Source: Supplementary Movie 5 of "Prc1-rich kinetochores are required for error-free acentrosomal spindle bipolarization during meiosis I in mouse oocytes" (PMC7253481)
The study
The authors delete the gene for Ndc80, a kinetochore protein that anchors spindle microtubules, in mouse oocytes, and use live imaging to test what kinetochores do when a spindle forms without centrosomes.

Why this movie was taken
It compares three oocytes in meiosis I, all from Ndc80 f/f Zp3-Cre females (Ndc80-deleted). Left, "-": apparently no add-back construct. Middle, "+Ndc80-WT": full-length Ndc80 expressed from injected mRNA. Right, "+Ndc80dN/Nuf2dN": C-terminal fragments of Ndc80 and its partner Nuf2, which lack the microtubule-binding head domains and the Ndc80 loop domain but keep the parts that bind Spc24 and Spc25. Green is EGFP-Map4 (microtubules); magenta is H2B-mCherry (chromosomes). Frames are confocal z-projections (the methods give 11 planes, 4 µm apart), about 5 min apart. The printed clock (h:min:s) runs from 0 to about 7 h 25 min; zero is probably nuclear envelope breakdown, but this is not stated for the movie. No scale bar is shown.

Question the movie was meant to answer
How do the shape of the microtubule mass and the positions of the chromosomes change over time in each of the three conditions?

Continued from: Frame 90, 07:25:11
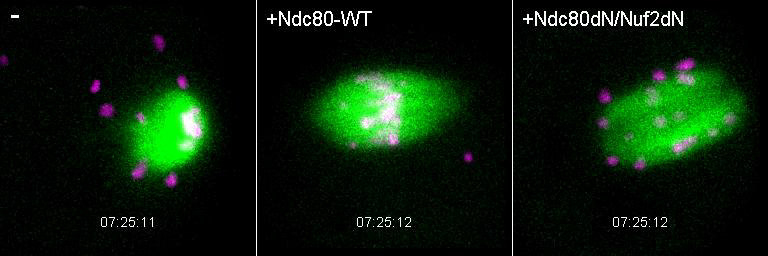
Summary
Mouse oocytes build a meiosis I spindle without centrosomes: motors and crosslinkers sort a microtubule ball into two poles, and kinetochores grip microtubules through Ndc80 to hold bivalents mid-spindle. All three oocytes began with diffuse microtubules and unaligned chromosomes, then formed rounded masses within about an hour.

Without Ndc80, chromosomes were scattered by 00:55. The array formed an oblique bar around 03:35 and several arms at 05:50, then rounded up after 06:30 and brightened into one focus by 07:10, leaving chromatin outside.

With Ndc80-WT, separate chromosomes surrounded a round mass until about 03:20. It elongated to about 1.4 times its width at 03:45, looked rounder again from 04:05, perhaps tilted, and drew out lastingly from 04:40. A central band formed by 05:30 and persisted imperfectly to 07:25.

With headless Ndc80/Nuf2, the compact mass was turning and slightly oblong from 01:30, showed two lobes by 02:55 and had a clear axis by 03:35. Its rough chromosome band broke up after 04:00, while the two-ended spindle lasted to the end, with repeated changes in apparent length and sometimes a forked end. No oocyte entered anaphase, but the undeleted control in the paper's Movie 1 does so only between 07:37 and 07:47.

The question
Without Ndc80, the microtubule mass kept changing between bars, branches and ovals, with chromosomes clumped or scattered (03:35, 05:50, 07:25). Ndc80-WT gave a tapered bipolar spindle with most chromosomes banded across its middle (05:50, 07:25), though some stayed off the band; its first elongation (03:45) came close to that of the undeleted control in Movie 1 (about 04:00). The headless fragments gave an early, lasting two-ended spindle (03:35) whose chromosomes spread along its flanks and ends (06:40, 07:25).

The movie clearly shows these courses for three oocytes. It only partly answers what Ndc80 does: bipolarity without the gripping heads or loop, but poor alignment, is suggested. Later work fits this: Ndc80–Nuf2 recruits the crosslinker PRC1 to kinetochores, and similar fragments partly rescue bipolarity [PMC12214816]. One oocyte per condition, projection and unknown construct levels limit this, and no crosslinker is imaged here. Nor does the movie show that bipolarity is lost for good: the Ndc80-deleted oocyte in Movie 1 also rounds up and brightens, by about 06:47, but becomes a two-ended spindle with scattered chromosomes after about 08:15.

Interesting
1. The headless-fragment spindle elongated about an hour before the Ndc80-WT one (1.4 times its width by 02:30, against 03:45) and its greatest apparent length was about a fifth longer (04:35, 07:05). Stable attachments are thought to limit elongation in mouse oocytes [PMC12214816]; fragment dose or an earlier start could also explain this. Confidence is low. Matching protein levels across many oocytes, with nuclear envelope breakdown recorded and lengths measured in 3D, would test this.

2. Large chromosome clumps lasted for hours in the two oocytes lacking gripping heads, whereas Ndc80-WT resolved separate bodies by 01:55. Yet the Ndc80-deleted oocyte in Movie 1 has mostly separate chromosomes by 01:35, so clumping does not simply follow from losing Ndc80; clumps present at the start may just persist. I am confident of the difference here, not of its cause. Labelled kinetochores and thinner optical sections in many oocytes could track each bivalent.

3. The headless-fragment spindle's end forked from 06:40 to about 07:10, beside a dense bundle carrying the large clump. Attachments may help focus poles, or the clump may nucleate its own bundle. Confidence is low to moderate, since tilt contributes. Pole markers in 3D, and local microtubule ablation followed by watching regrowth, could separate these.

